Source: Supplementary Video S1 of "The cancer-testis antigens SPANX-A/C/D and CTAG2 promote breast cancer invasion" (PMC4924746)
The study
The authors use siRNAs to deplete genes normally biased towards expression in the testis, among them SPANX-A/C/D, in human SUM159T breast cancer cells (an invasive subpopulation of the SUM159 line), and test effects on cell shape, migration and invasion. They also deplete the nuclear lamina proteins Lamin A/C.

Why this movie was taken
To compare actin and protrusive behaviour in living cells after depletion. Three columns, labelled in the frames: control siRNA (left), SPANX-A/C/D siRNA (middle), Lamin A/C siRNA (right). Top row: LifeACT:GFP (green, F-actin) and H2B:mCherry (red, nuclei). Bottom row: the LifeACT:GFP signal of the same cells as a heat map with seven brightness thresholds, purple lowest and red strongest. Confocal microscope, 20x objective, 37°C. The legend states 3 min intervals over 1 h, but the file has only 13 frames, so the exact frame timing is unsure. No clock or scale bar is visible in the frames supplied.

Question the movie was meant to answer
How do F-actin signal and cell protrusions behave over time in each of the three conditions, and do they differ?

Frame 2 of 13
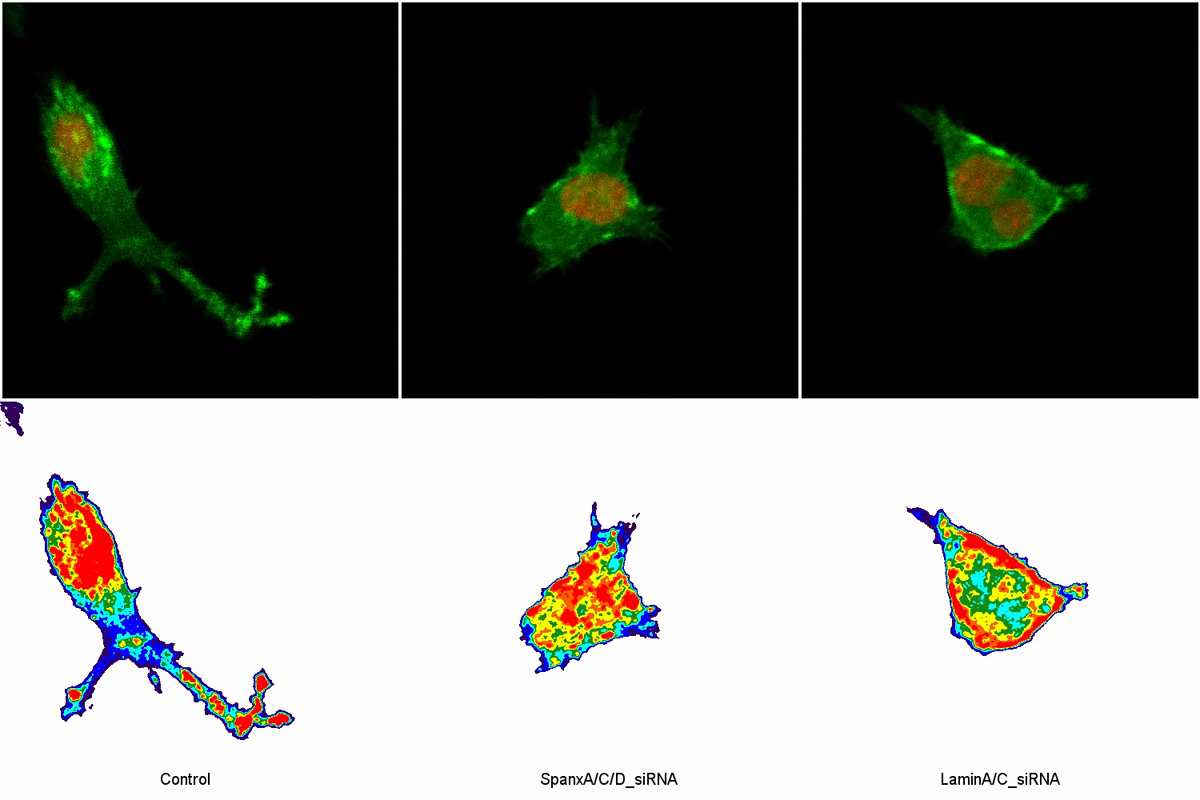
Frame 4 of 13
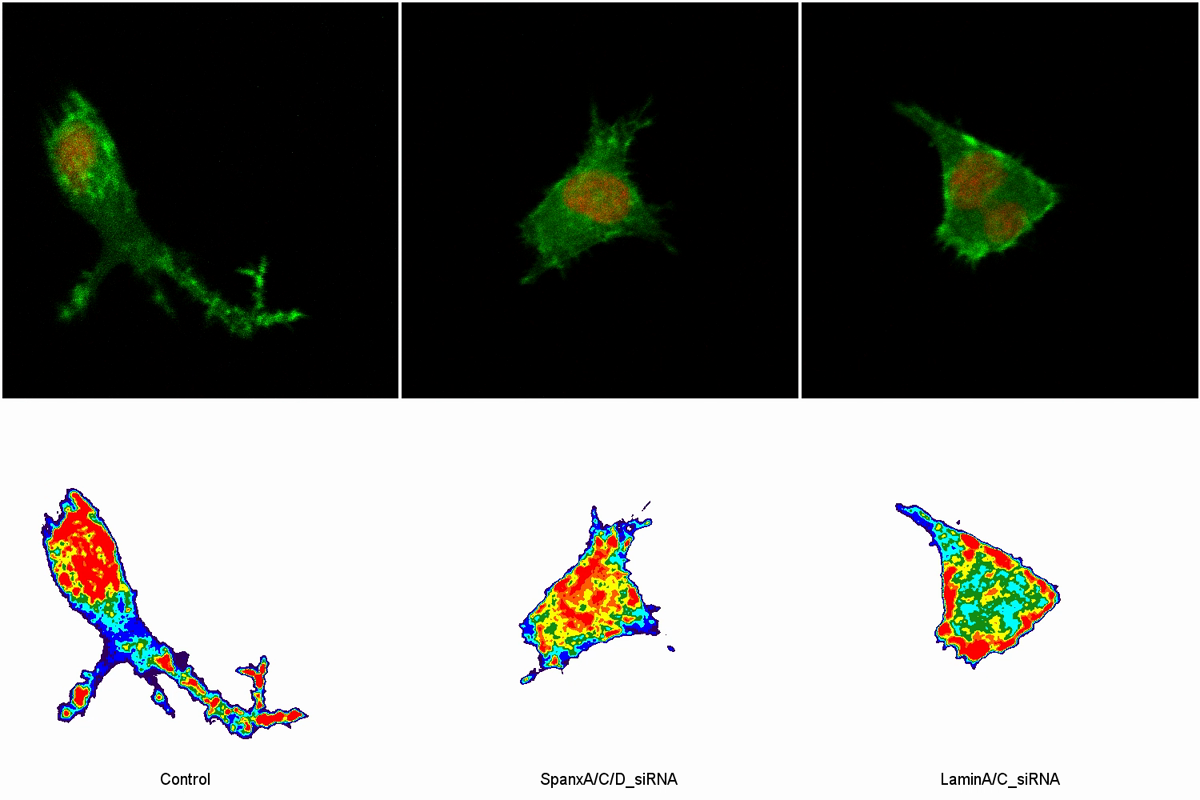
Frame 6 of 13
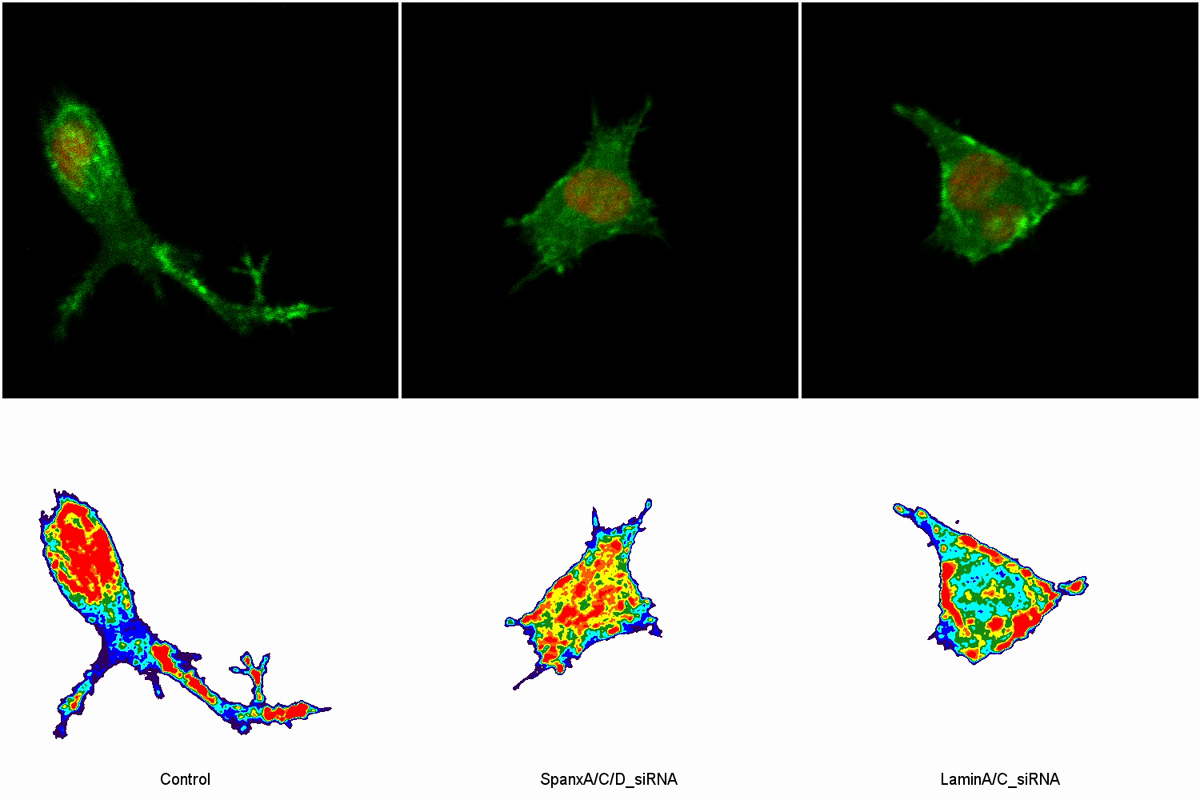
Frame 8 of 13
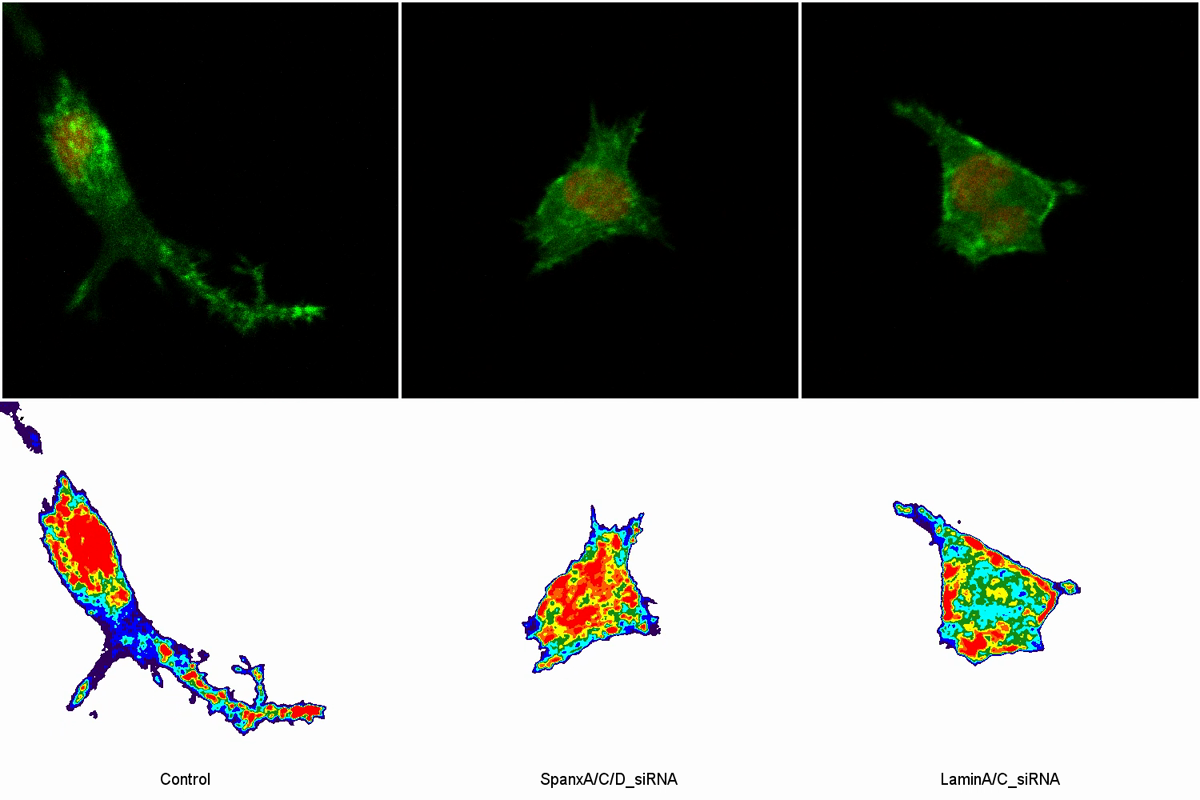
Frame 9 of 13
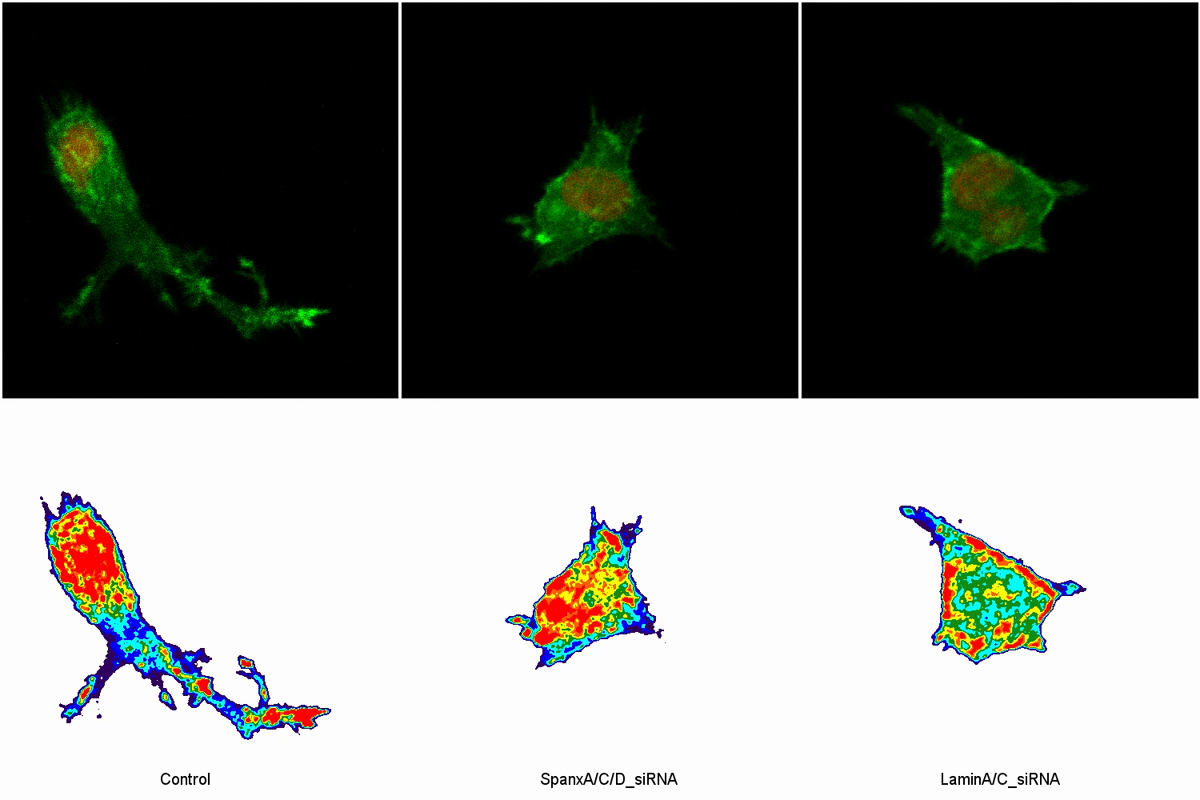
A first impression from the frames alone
Two facing protrusions approach and withdraw together about every three frames, with closer approaches each time. The frames show the control cell pushing out long points at 5, 8 and 11, with a small point at 2. The neighbour's process is in view at each of these and both are withdrawn at 6, 9 and 12. Three details go beyond the notes. The neighbour reaches further into view at 8 and 11 than at 5, and the gap is narrowest at 11. The two tips lie roughly on one line. The neighbour is already in view one frame before the points of 8 and 11 (at 7 and 10), while the control end is still blunt, so it may lead. The two move in opposite directions, so stage jitter cannot explain it. Inference: repeated probing could come from short-range signalling, substrate strain, or a thin thread too dim for the LifeACT threshold; joint withdrawal resembles contact repulsion, but no contact is seen. With three or four cycles sampled near the frame rate, chance or aliasing remains possible.

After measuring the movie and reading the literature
Two neighbouring cancer cells sometimes lunge together
In the one pair of cells filmed, a control cell's nucleus-bearing end moved towards its neighbour in 3 of the neighbour's 5 visits and pulled back with it each time, but two of those events carry the link, so chance is as likely as a real connection.

This is one pair of cells over 13 frames, and the decisive tests (many pairs, labelled matrix, faster imaging) cannot be run on the file. The simplest count does not reach significance: the neighbour's process enters view five times and the control cell's nuclear end advances in three of them, at frames 5, 8 and 11. By steps, the nucleus moves towards the neighbour in 4 of 12, always while the neighbour advances, but the neighbour advances in 8 of 12 (Fisher p 0.14).

What is seen is nevertheless real movement. Points form at 5, 8 and 11 and both cells have withdrawn at 6, 9 and 12. Over all steps the changes co-vary, 0.48-0.67 for tip and 0.57-0.72 for nucleus. The sectors facing the neighbour carry the positive correlation and the foot side the opposite sign, while 1 of 72 sectors in the other two cells is as high. The reader missed that part of the protrusion is the cell body swinging: at frame 8 the nucleus moves about 3.3 um towards the neighbour, the junction half as much and the far LCP hardly at all. Stage drift cannot do this, since the neighbour moves the other way.

The link rests on two events. Dropping the steps around frames 8 and 11 leaves tip correlations of 0.01-0.40 and nuclear ones of 0.36-0.46, none significant. Positions do not correlate significantly, and the neighbour does not lead. Frames 2-3, 10 and 13 are counter-examples. 'Closer each time' fails, because the gap was smaller at 2 than at 5 and, in the paper's 57 min panel, is wider than at 48 min. The rhythm is unsafe: panels 9 min apart match movie frames two apart, contradicting 3 min per frame. Nothing bridges the gap above the edge halo, and a faint spot at the gap site is not unique.

Independent cycles that happened to align are slightly favoured, given reported single-cell periods of about 5-8 min. A shared pull through soft matrix remains open but untested. Repeated touch and retraction of endothelial pairs on compliant gels (PMC4133044), pre-contact extension along fibres and correlated matrix fluctuations between pairs are known. The source paper's passages describe only LCP tips extending and retracting; Fig. 3B shows the neighbour without comment, and Figs 4, 5, S1 and S2 do not show this experiment. What is left is a suggestive anecdote of a known kind.

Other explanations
1. Mechanical coupling through soft collagen/Matrigel, about 37%. For: at frame 8 displacement is graded, nucleus > junction > distal LCP; facing and far sectors have opposite signs; the two cells move in opposite directions; LCP-assay cells sit on 5 mg/ml Matrigel plus 2.1 mg/ml collagen I (same gel in the movie is inferred). Against: matrix not imaged; counter-examples at 2-3, 10 and 13; not robust to dropping 8 and 11.
2. Brief contact or dim tether, then repulsion, about 8%. For: gap about 4 um at 11, faint spot at 12-13. Against: no excess bridge signal, spot not unique; frame 5 withdraws from a gap of about 14 um.
3. Acquisition artefact (stage, focus, missing frames), about 7%. For: at least 8 positions imaged in parallel; timing inconsistent; focus changes could make the neighbour come and go. Against: opposite directions, near-still distal LCP, nuclear area 1,656-1,932 px and template correlation 0.97 or more.

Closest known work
Nearest opened: PMC4133044 (passages): models, and summarises from Reinhart-King 2008, endothelial cells on compliant gels that repeatedly touch and retract. Same: repeated approach and withdrawal of a pair. Different: real contact, endothelial cells, synthetic gel. The original, PMC2599854, could not be opened. Left as new: possible joint whole-body swing without visible contact, in one breast cancer cell pair.
PMC10797481 (opened, passages): endothelial cells extend and migrate towards each other through deformable fibres before contact; no repeated joint withdrawal in the passages read.
PMC10400639 (opened, passages): correlated matrix fluctuations between pairs of communicating cells, tested against different pairs; matrix, not protrusions, is measured.
PMC9395190 (opened, passages): single-cell contraction-extension cycles of about 5-8 min; supports the independent explanation.
PMC10605924 (opened, passages): cancer-cell protrusions extend, retract and pull collagen; no facing pairs in the passages read.
PMC6396918 (abstract opening only): keratocytes turn before touching, attributed to substrate elasticity.

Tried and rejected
Whole-frame phase correlation locked on to fixed borders or blocks; replaced by local template matching. A check's neighbour mask included the control flank and panel border; redone in a check. Right-column nuclear track discarded because its two nuclei merge and split. Dim bridge at frame 11 failed the edge-halo control. Residual spot as proof of contact rejected: frame 13 has comparable spots elsewhere. Alternating frame-to-frame change as a sign of missing frames: weak. Neighbour-leads rejected by lag correlations. Coupling as the preferred explanation was withdrawn after the sign table and the test leaving out frames 8 and 11.

